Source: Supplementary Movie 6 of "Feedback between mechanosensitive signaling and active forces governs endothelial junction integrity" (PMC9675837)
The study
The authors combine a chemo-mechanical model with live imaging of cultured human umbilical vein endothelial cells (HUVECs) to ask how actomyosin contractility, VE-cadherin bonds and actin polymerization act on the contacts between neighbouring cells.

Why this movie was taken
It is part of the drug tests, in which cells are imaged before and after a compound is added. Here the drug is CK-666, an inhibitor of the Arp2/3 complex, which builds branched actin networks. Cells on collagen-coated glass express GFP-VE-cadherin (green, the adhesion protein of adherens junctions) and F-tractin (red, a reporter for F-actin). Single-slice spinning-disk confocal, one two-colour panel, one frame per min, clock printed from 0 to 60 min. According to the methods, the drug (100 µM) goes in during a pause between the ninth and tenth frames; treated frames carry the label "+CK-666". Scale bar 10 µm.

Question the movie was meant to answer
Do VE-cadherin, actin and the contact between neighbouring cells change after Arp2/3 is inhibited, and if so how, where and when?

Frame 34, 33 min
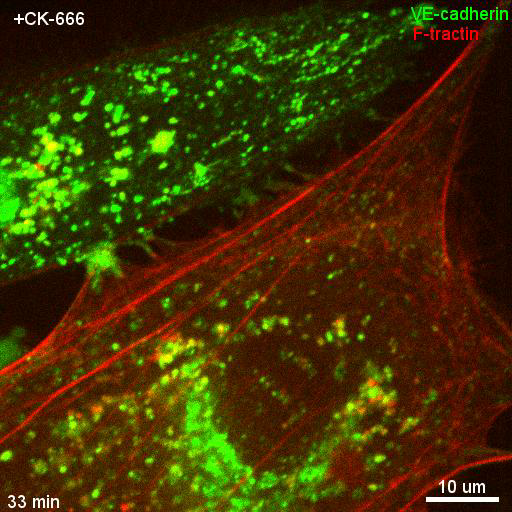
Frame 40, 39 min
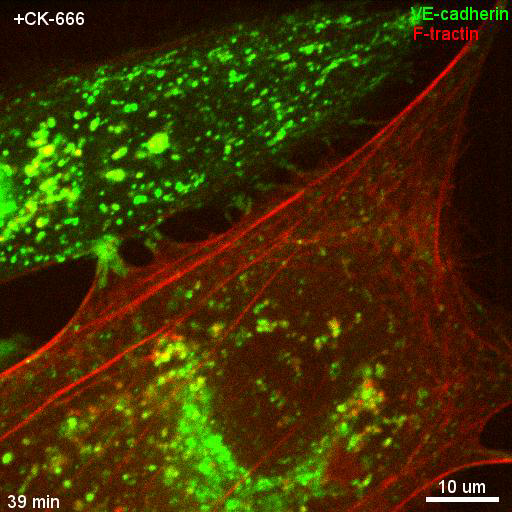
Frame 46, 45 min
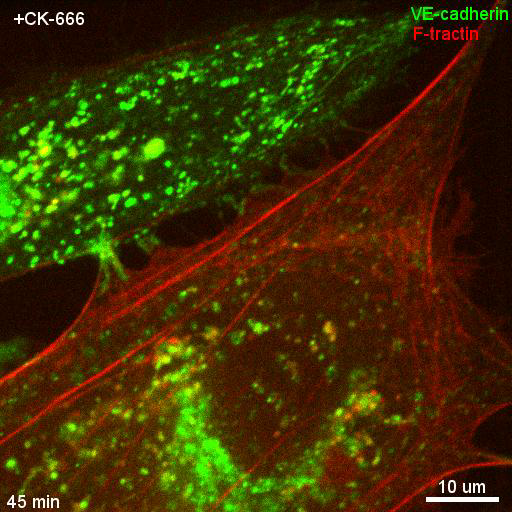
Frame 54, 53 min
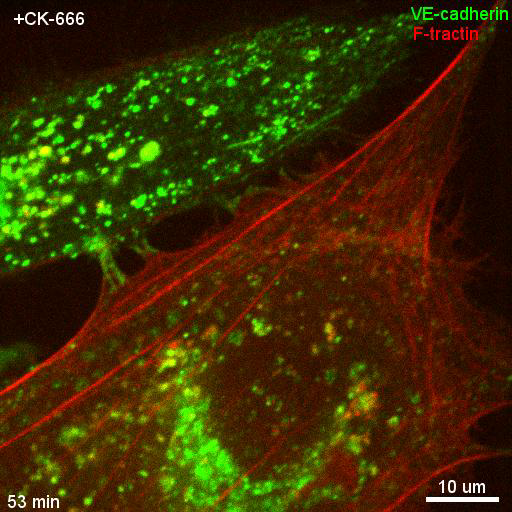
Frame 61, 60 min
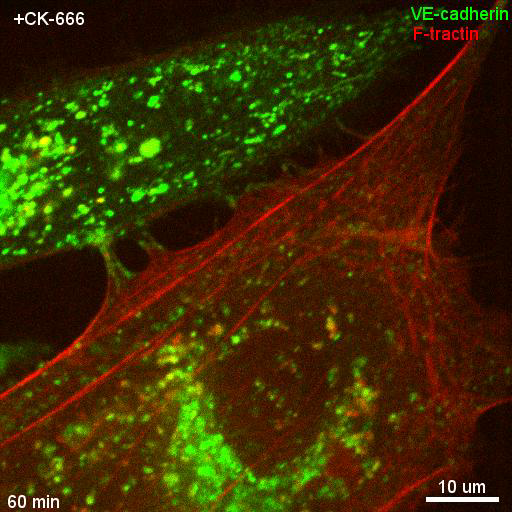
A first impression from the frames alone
Protrusion returns on a free edge under CK-666 while the junction gaps stay open. Seen: F-tractin-rich protrusions come and go near this edge before the drug and are absent for about 30 min after it. A ruffled sheet then grows about 5 µm from about 42 min, thins to spikes by 53 min and spreads again by 60 min. Over the same period the lens-shaped gap grows from about 33 to 43 µm². Known: CK-666 spares branching by some Arp2/3 complexes in purified assays, and formins build actin without Arp2/3. Inference: protrusive capacity returns locally, but wide gaps may lack a substrate, a nearby membrane or local activation, so lost protrusion alone may not explain failed resealing. The early protrusions were assigned to a neighbouring cell, so this may be one reactivated site or two different cells.

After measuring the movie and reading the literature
Cell protrusions return despite an actin-branching blocker
In both available movies of blood-vessel cells given an actin-branching blocker, sheet-like protrusions shrink and then grow back at some sites within tens of minutes, in one movie straight into the gap between cells, while the measured gaps stay open.

The movie asks whether a contact can be remade once Arp2/3 is inhibited. The first reader saw protrusion return on a free edge while gaps stayed open.

The late protrusion is there, at one free edge. Fans of F-tractin outside the arc appear at frames 43-50 and thin to spikes. Area beyond the arc rises from 50-58 to 82 um2 and is back to 51 by frame 61, so the gain is brief. The silence before it is overstated: a pale sheet persists and retracts, and spikes return by frame 36. The earlier ruffles probably belong to a neighbour, so this may not be one site reactivated. The lens gap widens from 34.5 to 49.5 um2 between frames 34 and 61.

The other CK-666 movie breaks the proposed contrast. At one site in its left gap the sheet shrinks to 35 um2 by frames 16-20 and regrows to 149 by frame 44, at any of three thresholds, starting 10-13 min after drug, while the total gap grows from 204 to 395 um2. Three other stretches of the same edge regrow only partly, briefly or late. So in 2 of 2 movies protrusion regrows somewhere under CK-666, once in a gap, and protrusion somewhere along the edge is not enough to close the gaps.

I had read the Movie 7 contact as lacking a VE-cadherin line. By eye it has spots and strands, unlike the rim on undrugged sheets. Measured, its ridge ratio of 1.36-2.40 overlaps the undrugged 2.01-2.54, so a failure of junction assembly is a lead from one contact, not a result. Undrugged gaps also fill and then reopen.

Cause is untested. There is no vehicle movie, and an undrugged cell also goes quiet and then bursts. Spared Arp2/3, formins, drug loss and ordinary intermittency all remain.

The paper reports loss of protrusions and irrecoverable gaps, yet its Fig. 5f plots a low non-zero protrusion plateau and Fig. 5h outlines a small protrusion in a treated cell. Fig. 6 and Fig. S8 show gaps only. Recovery of lamellipodia in an Arp2/3 inhibitor is known in growth cones. This is an endothelial case of a known kind; the source's reference 30 could not be read.

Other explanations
1. Only free edges recover because gaps lack substrate, nearby membrane or activation. For: smooth gap margin in Movie 6 (1 of 1 lens gap). Against: a sheet fills part of the Movie 7 gap. As a general rule 0.1; locally in Movie 6 not excluded.
2. Ordinary intermittency. For: undrugged Movie 1 has gaps without sheets at frames 24-31 and a burst from frame 33. Against: VE-cadherin breaks into strands and sheets shrink soon after drug in 2 of 2 movies. No vehicle movie. 0.35 for the timing of return.
3. Drug loss or dilution. For: single addition. Against: regrowth within 10-13 min in Movie 7 and continued gap growth. 0.15.
4. Arp2/3-independent sheets or spared Arp2/3 isocomplexes. For: literature only (PMC11316031 abstract, PMC4713067). Untested; a sub-mechanism of the main explanation, 0.4.
5. The sheet belongs to another cell. For: early ruffles stand off from the arc next to a VE-cadherin contact line that marks a neighbour. Against: the late fan joins the arc. Early ruffles 0.7; late sheet 0.3.
6. Focus or display change. 0.05.

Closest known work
Nearest opened: PMC4713067. Growth cones, 50 uM CK-548: lamellipodia retract then recover in 5-8 min, abolished by Rac1 inhibition. Same: loss then return in an Arp2/3 inhibitor. Differs: neuron, other drug, partial dose, no junction; it states that high concentrations above 100 uM abolish motility. Left as new: the same course in two HUVEC movies with CK-666, once inside an open junction gap.
PMC4072770 (opened): MCF10A, CK-869 and high CK-666: cortactin lamellipodia lost, large unstable protrusions lasting under 30 min. Differs: hours of treatment, matrix adhesion.
PMC5738342 (opened): HUVEC, CK-666 blocks JAIL; no late return in the passages read.
PMC7815704 (opened, no CK-666 match).
PMC11316031 (abstract only): CK-666 acts differently on Arp2/3 isocomplexes.
The source's reference 30 (Arp2/3 blockage and junction breakdown) was not read: not available by the id tried, and a title search from memory did not return the paper I expected. It could hold this observation.

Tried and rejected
Free-edge versus gap rule: rejected by Movie 7. Full 30 min silence: rejected. Lasting gain at the Movie 6 edge: rejected, baseline by frame 61. Clean loss of VE-cadherin at the regrown contact: not upheld by the ridge test, which finds the visible lines (pre-drug and Movie 1) but overlaps with the drugged contact; vesicles can raise the drugged values. 'Control gaps reseal for good': rejected; Movie 1 dark pixels 1274 at frame 35, 574 at 44, 495 at 50, then 1701 at 56 and 809 at 59. Pre-drug baselines and lens-gap values before frame 34: not used.

